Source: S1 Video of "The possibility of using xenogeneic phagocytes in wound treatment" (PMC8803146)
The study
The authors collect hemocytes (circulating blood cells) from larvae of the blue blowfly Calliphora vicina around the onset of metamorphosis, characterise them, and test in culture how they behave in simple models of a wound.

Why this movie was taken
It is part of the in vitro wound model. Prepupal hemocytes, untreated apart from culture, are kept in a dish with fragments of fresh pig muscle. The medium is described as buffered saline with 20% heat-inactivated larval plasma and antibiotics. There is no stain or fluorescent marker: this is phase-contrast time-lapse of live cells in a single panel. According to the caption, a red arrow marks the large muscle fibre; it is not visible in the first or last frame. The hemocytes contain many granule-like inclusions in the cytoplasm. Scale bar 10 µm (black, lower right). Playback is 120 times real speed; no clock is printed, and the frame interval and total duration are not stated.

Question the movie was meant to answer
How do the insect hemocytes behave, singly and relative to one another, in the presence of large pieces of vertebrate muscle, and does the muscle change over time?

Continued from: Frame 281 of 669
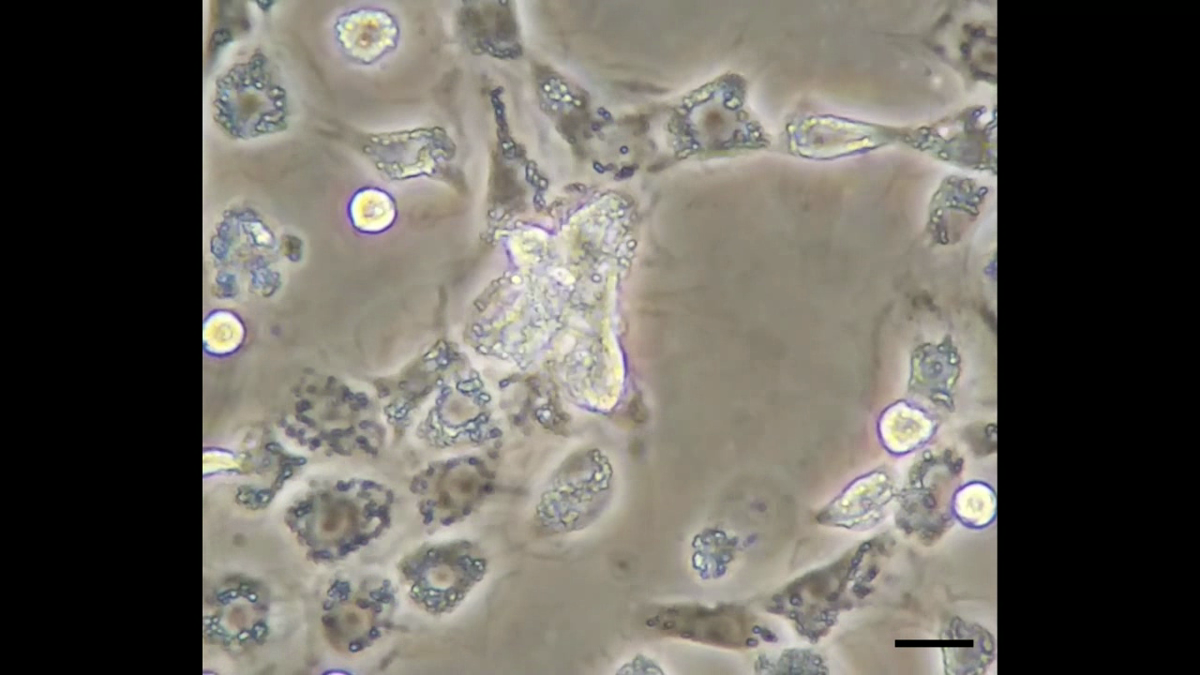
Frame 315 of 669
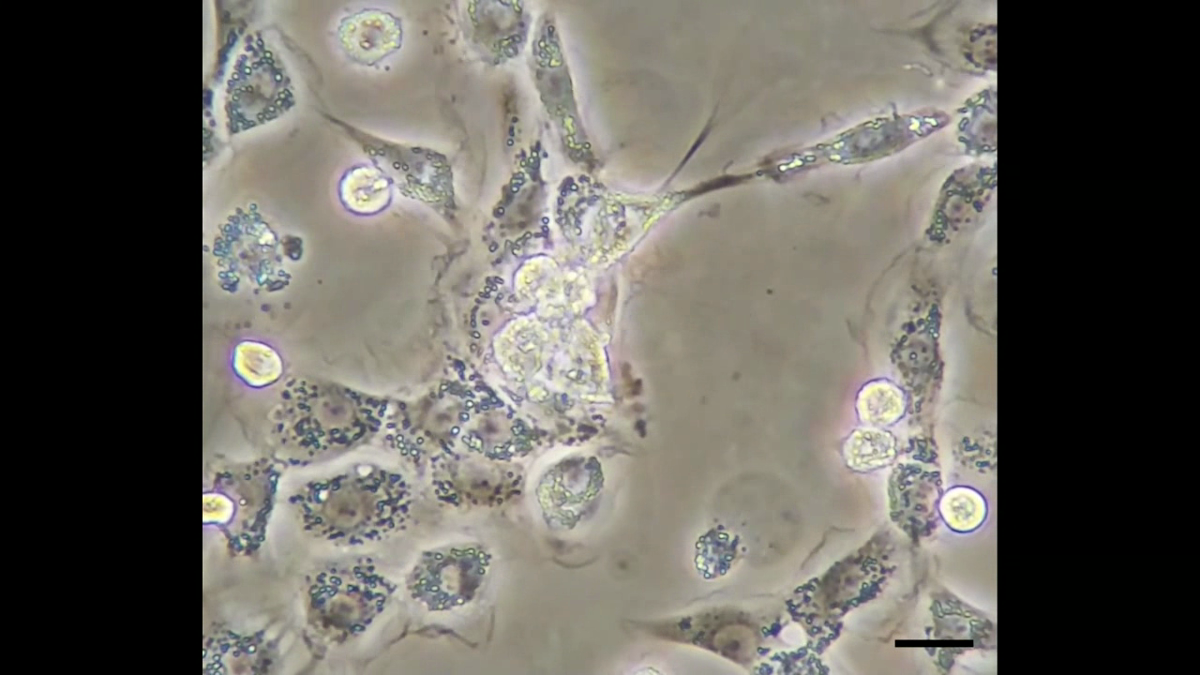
The hemocytes around the hidden muscle are drawing in a neighbour while packing more tightly. Early on, the seemingly continuous mass resolves into at least four bright, rounded or oval cells, so the joined lobes I described were overlapping cells rather than evidence of fusion. The bright core then shortens to about 19 µm as its upper oval cell rounds up against its partner, while flatter, granular cells border it above, along one flank and below. This fits early encapsulation, but also nodule formation: no striated fibre reappears.

The angular hemocyte in the upper chain moves about 18 µm, fastest late on, and ends stretched against the core. It trails a dark strand, probably a retraction fibre, and keeps a thin bridge to the spindle cell behind. Its tight, concave edge suggests actomyosin tension. This is the clearest inward movement so far, but its prior contacts make pulling through cell-cell adhesions as plausible as chemotaxis.

Elsewhere, flattened hemocytes join end to end, and a bright spindle cell rounds up beside another.

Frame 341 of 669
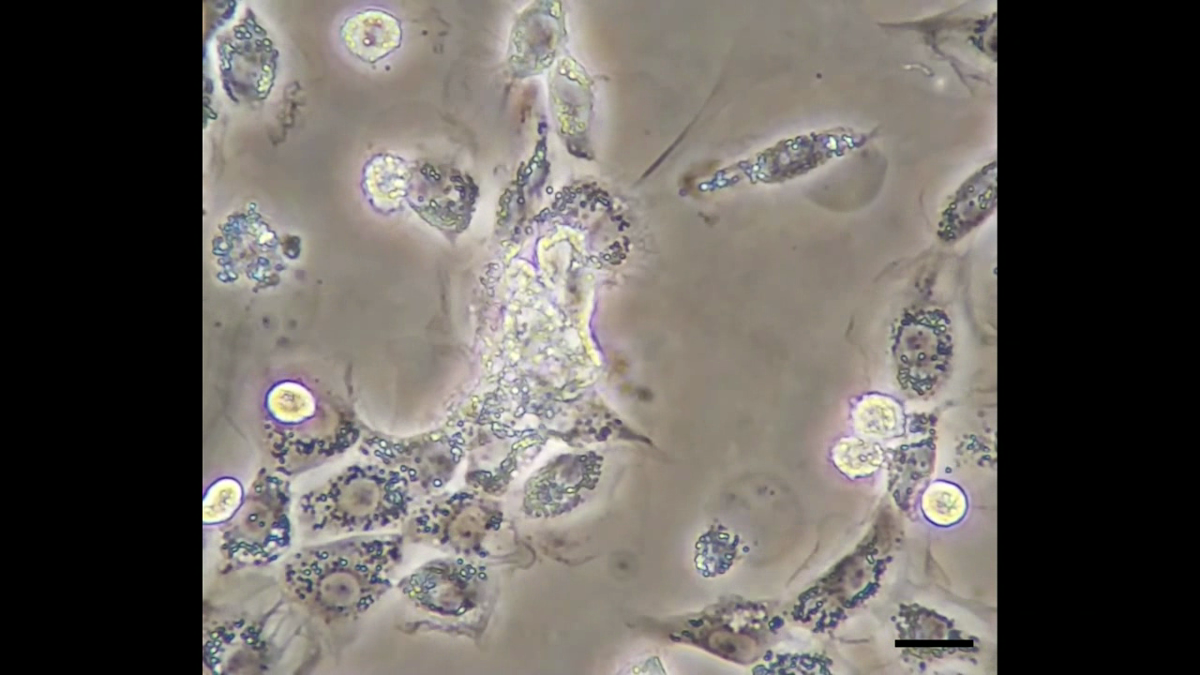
The hemocytes are cutting one tie to the aggregate while spreading over its surface. Early on, the bridge to the outer spindle cell breaks; the inward-moving cell rounds, then spreads over the core's upper end with its granules in a curved band behind a thin rim. The parted spindle cell shortens and later swells a smooth, granule-free bulge, perhaps a bleb. The dark strand stays where it was after the cell withdrew, so it may be an abandoned retraction fibre or debris.

The core's domed cells lose their distinct outlines early, and the bright mass lengthens from about 19 to 26 µm, so the tight packing was temporary. A neighbouring granular cell stretches along its foot with a smooth concave edge, suggesting tension between adhesions. Flattening over a core resembles encapsulation, but no striated muscle is visible.

Below, spreading hemocytes close gaps, and a bright round cell shifts about 6 µm onto a neighbour. The upper left pair also tightens as the angular cell withdraws its long process, away from muscle, so cell-cell adhesion remains a sufficient explanation.

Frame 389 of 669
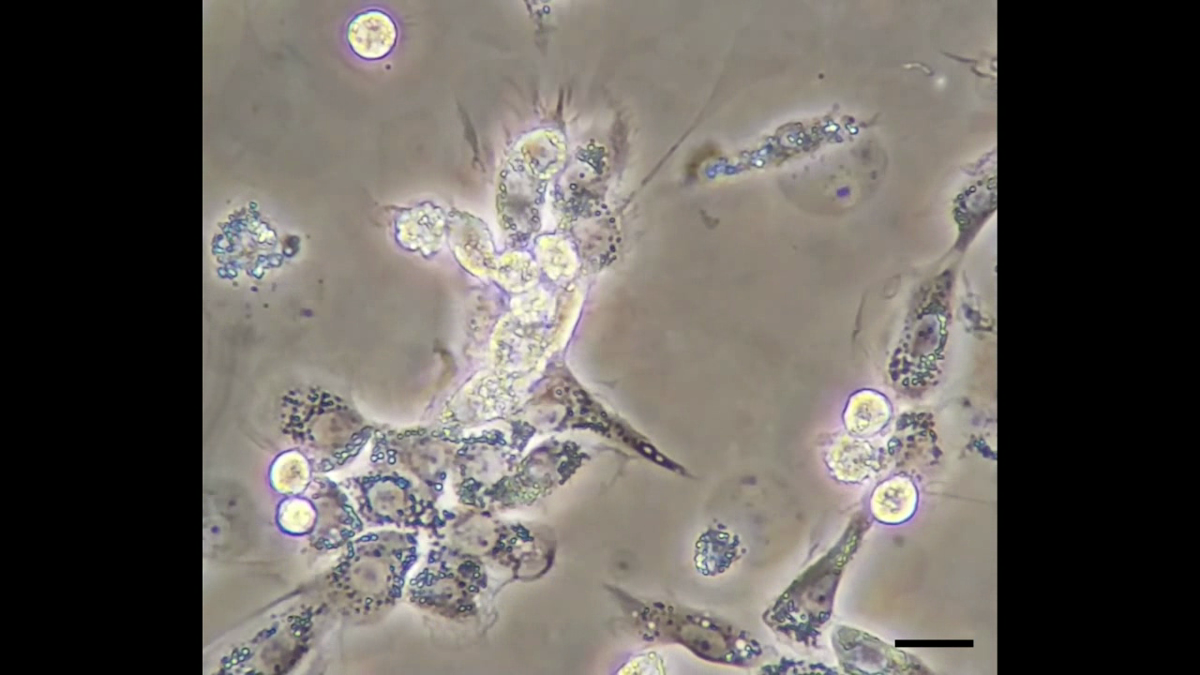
The hemocytes are hauling their neighbours into the aggregate, and the upper chain collapses onto it. The outermost cells of that chain close up steadily. Late on, the trailing one stretches on a thin tether, then loses it and rounds up about 15 µm from where it began, leaving a fringe of retraction fibres. The detached pair also joins after its angular member touches the chain. Contact before displacement favours actomyosin pulling through cell-cell adhesions, although chemotaxis could add to it.

The core narrows and again resolves into domed cells. No striated muscle reappears, so encapsulation remains unproven. At its foot, a hemocyte extends a pointed process away, perhaps as an anchor against this tension.

Below, flattened cells close gaps. One moves inward about 10 µm, carrying a round cell whose tail thins and detaches.

The isolated spindle cell's bulge persists while its body becomes thin and ragged; I would now favour membrane damage or death over an ordinary bleb.

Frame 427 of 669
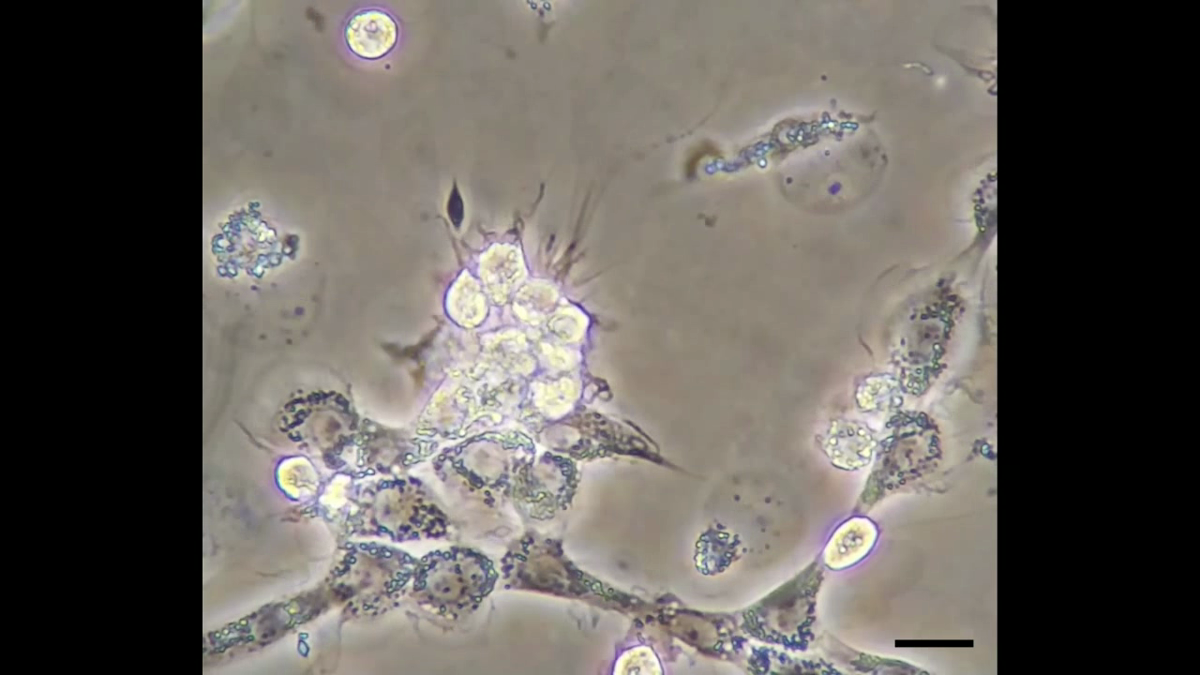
The hemocytes of the upper chain complete their collapse, turning it into one compact cap of domed cells on the aggregate. The top cells first round up, then are drawn down about 15 µm in all, leaving a fringe of retraction fibres; this fits actomyosin contraction while cell-cell adhesions hold. Late on, a dark, spindle-shaped body like those that moved among the cells earlier appears fully formed within about two frames and settles beside the tethers. It probably came from under the cap or from suspension, because no tether is seen pinching it off. No striated muscle reappears, so nodule formation remains as likely as encapsulation.

At the side of the lower group, a small round hemocyte shrinks into an angular, very refractile body, and its granular neighbour curves around it and closes over it by mid-interval. This looks like the clearing of a dying cell by phagocytosis, though simple overlap is not excluded.

Below, a hemocyte loses its rounded bulge, stretches away from the aggregate and joins the separate spindle cell by mid-interval. This links the two groups into an arched chain, while a gap widens between it and the cells above. Here adhesion competes with the inward pull, which argues against universal attraction to muscle. A round cell between two neighbours lengthens into an oval, probably under similar tension.

The isolated cell keeps its clear bulge and ragged granules, supporting membrane damage or death.

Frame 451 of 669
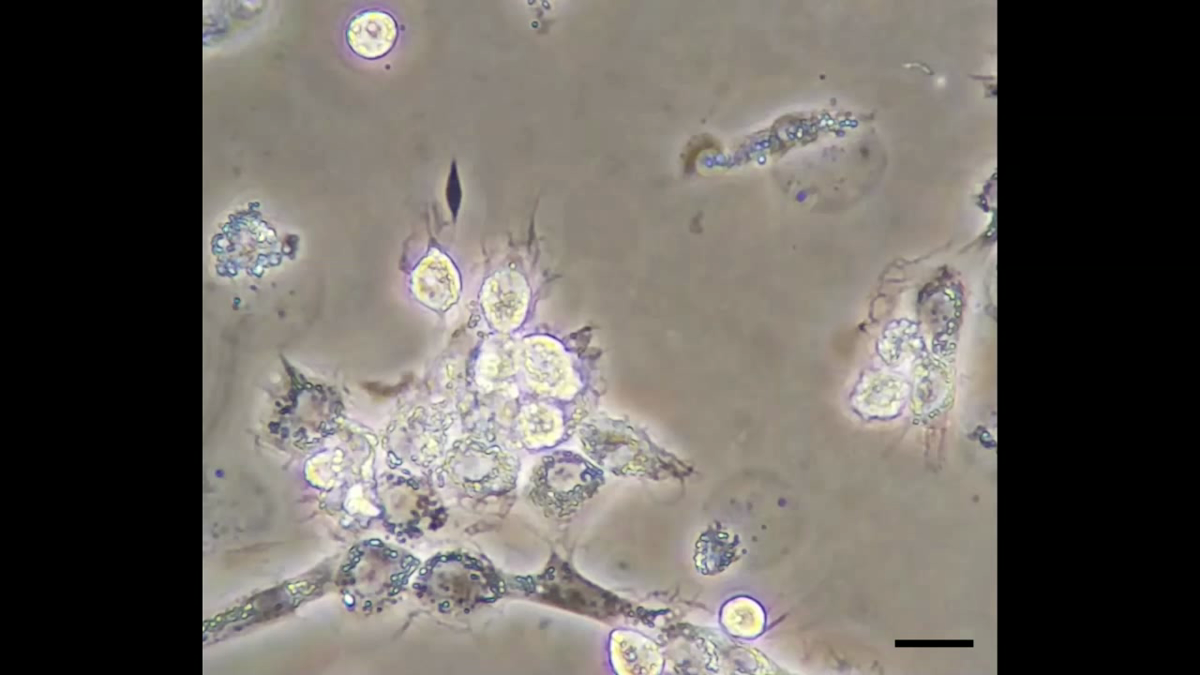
The hemocytes pull their arched chain until it breaks. As the lower cells contract, the oval cell between the two groups rounds up and is dragged about 12 µm toward them, drawing its link to the side group into a thin cable. The link then parts within four frames, probably under 20 seconds at ordinary playback rates. The round cell jumps about 5 µm farther, while the side group springs back by about 7 µm and compacts, leaving trailing fibres. Recoil in opposite directions shows the chain was under tension, probably actomyosin-driven, and that pulling alone can move cells without chemotaxis.

The aggregate's cap loosens: one domed cell separates toward its tethers and granular cells re-emerge below, so the collapse I called complete was reversible. No striated muscle reappears.

In the swollen, clear bulges of isolated cells, dark specks change position from frame to frame, suggesting free diffusion in dilute fluid. That fits membrane damage and lost cytoskeletal support.

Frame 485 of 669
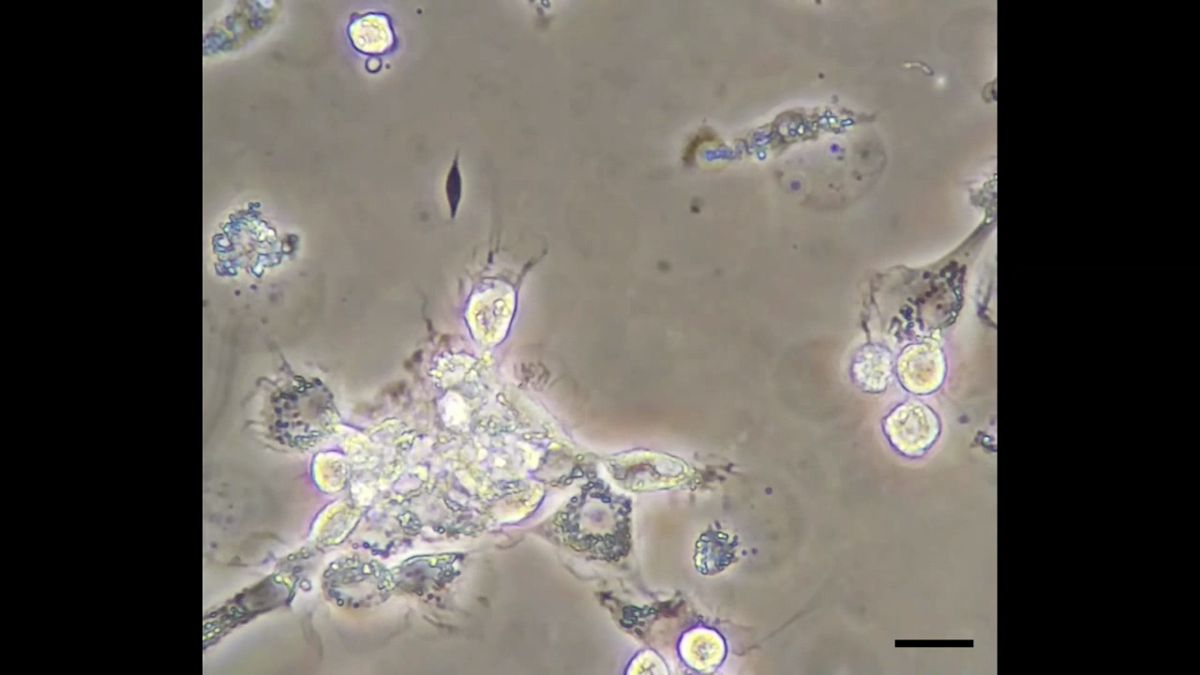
The hemocytes are spreading over one another, so the aggregate changes from a stack of domes into one low, granular mass. The cell I had described as separating toward its tethers instead moves about 12 µm inward, meets its domed partner and flattens onto the mass; that separation was brief. The dark body stays put after the cell leaves, so it is probably stuck to the dish. Blurred boundaries fit overlap, as in earlier cycles, and need not mean fusion. No striated muscle reappears.

Below, the remaining chain snaps within about six frames: the two rounder cells recoil roughly 4 µm one way and the dark cell about 8 µm the other, again revealing stored tension. The granular cell at the aggregate's foot keeps a strand to the recoiled group, and a taut, smooth edge forms along the base.

The side group separates into three spheres beneath a cell stretching toward the group's outer neighbour. An isolated round hemocyte starts blebbing late, perhaps through cortical contraction or early death.

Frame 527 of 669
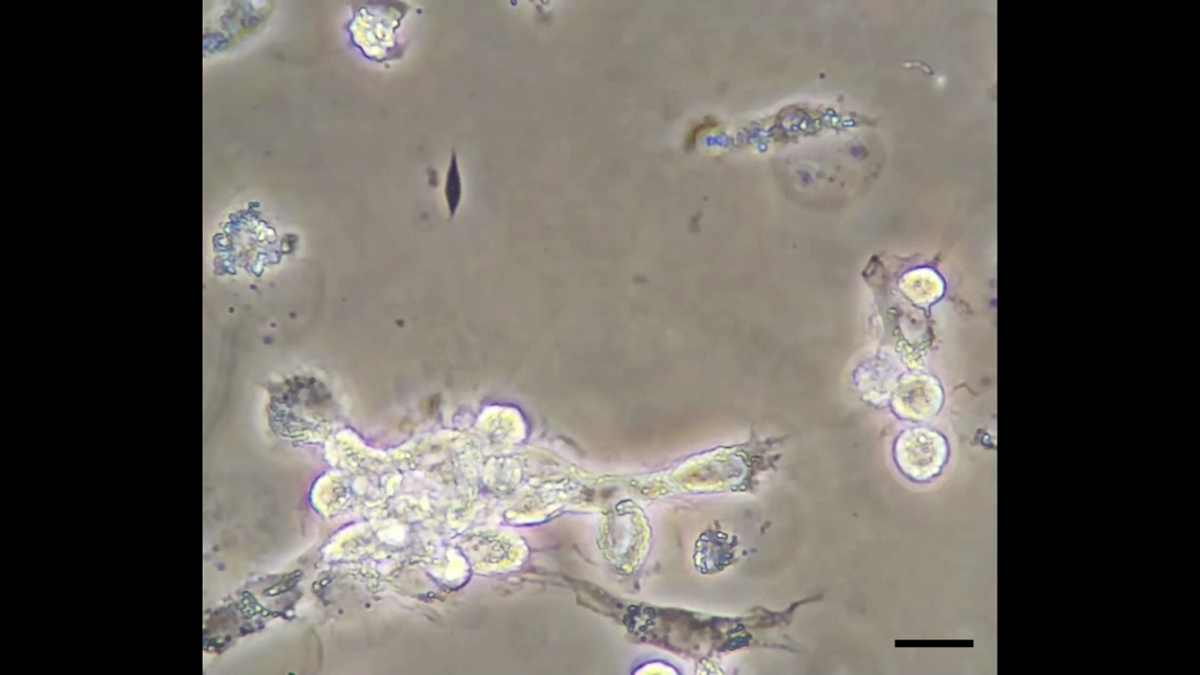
The hemocytes tighten the aggregate again, and the low granular mass resolves into domed cells along its margins, so that spreading was temporary too. Its top cell leaves its tethers and travels about 14 µm onto the mass, mostly in the first half, then stays rounded there. No striated muscle reappears.

Other cells resist this pull. The spindle cell on the flank shifts roughly 7 µm outward behind a frayed tip, stretching its link into a narrow bridge; it is probably crawling while still attached. The foot cell lengthens toward the lower group, then parts from it late and snaps up against the bridge before hanging back as an oval. The lower dark cell elongates sideways.

In the side group, a cell at the outer edge rounds up, trailing fibres, and is drawn about 14 µm into a column, again after prior contact and away from visible muscle.

The isolated blebbing cell repeatedly changes lobes and puts out a small flat skirt, which favours active cortical contraction, although apoptosis is not excluded.

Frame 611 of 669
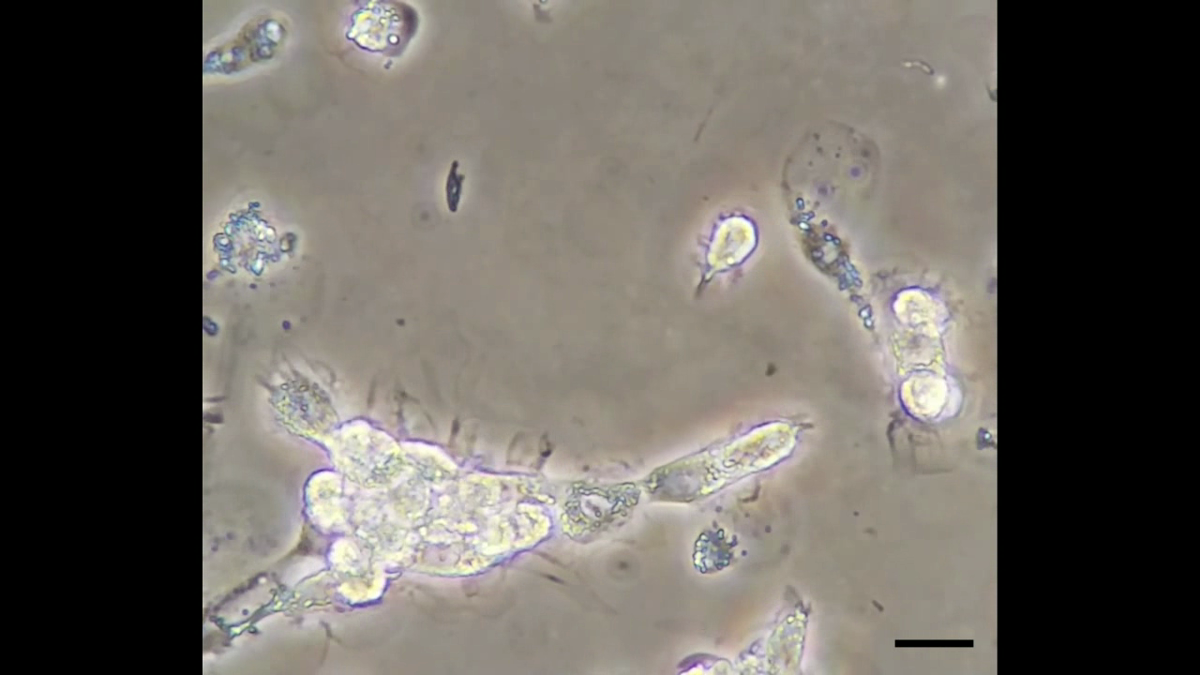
The hemocytes tie themselves to the lower cell again and then pull free, and the aggregate gathers the released cells into its edge. A granular cell at its foot and the hanging oval cell both stretch to the lower cell early; the first link thins to a dark cable. It fails around mid-interval and the second soon after. The lower cell withdraws while the oval cell springs into line with the spindle cell, leaving a smooth lower margin, as shared actomyosin tension would produce. No striated muscle reappears.

A small dark bead gathers on the failing cable and stays on its thread, so this one was probably pinched from stretched cytoplasm. A larger dark body beside the lower cell appears before the cable fails and switches between rounded and angular outlines, while the older one above the aggregate contracts from a long spindle to a short one. Such changes suggest contractile living bodies, of unproven origin, rather than debris.

Late on, a bright hemocyte enters from outside the field, presses against the isolated swollen cell and moves on, travelling roughly 34 µm in all. The swollen cell's granular body swings round during this contact while its bulge stays nearly still, so it was probably pulled passively, consistent with a dying cell. The side column shortens from about 28 to 17 µm, largely because its end sphere loses its hold and swings alongside the other cells.

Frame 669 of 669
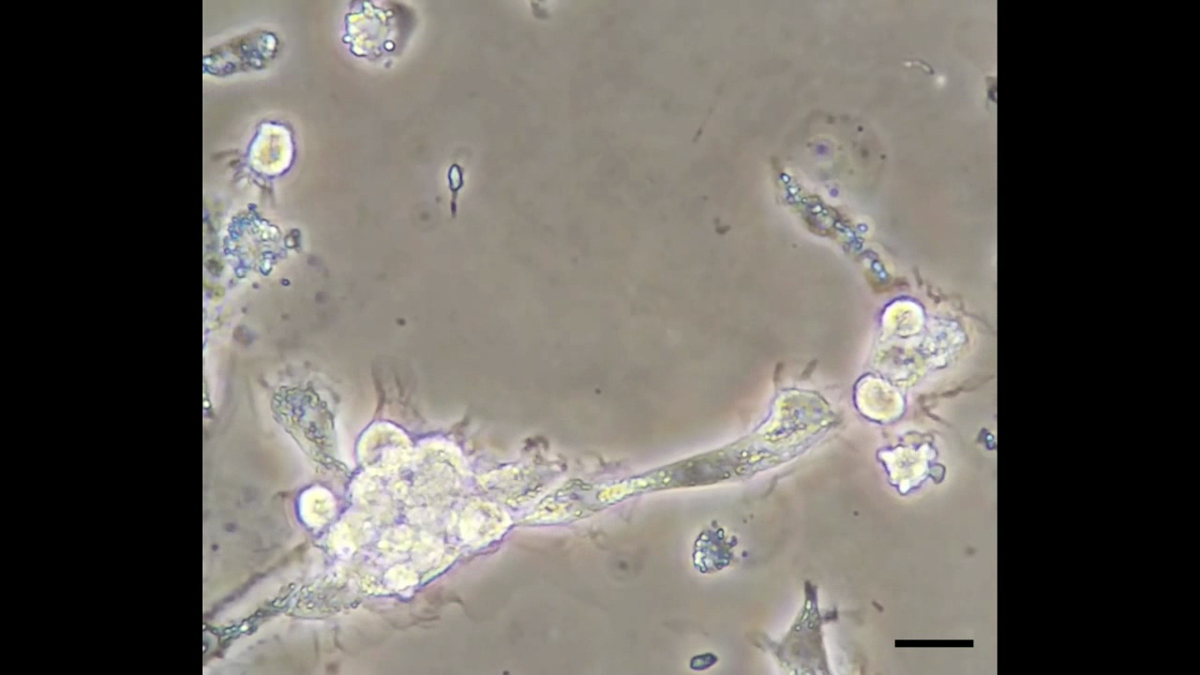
The hemocytes end the movie as a compact aggregate with an anchored arm pulling against it. The mass shortens from about 32 to 24 µm, while the aligned spindle and oval cells stretch outward and fan over the dish with short spikes. Their link thins to a neck by mid-interval, then thickens with granules as cells overlap, so this time adhesion holds under tension.

The free bright hemocyte, apparently the same cell throughout, covers roughly 80 µm, probably within five minutes, repeatedly changing heading. Neighbours stay put, which favours amoeboid crawling over flow. It comes closer to the aggregate at first, from about 54 to 39 µm from its centre, then passes the reshaping dark body and turns off without joining either: motility without lasting attraction.

The round cell that had swung alongside the side column leaves it and blebs vigorously, from cortical contraction or early death. The swollen cell's bulge fades, consistent with membrane failure.

No striated muscle reappears. The movie shows hemocytes gripping, bending, splitting and covering the muscle and apparently tearing off a small piece; digestion, true encapsulation and chemotactic recruitment remain unproven.

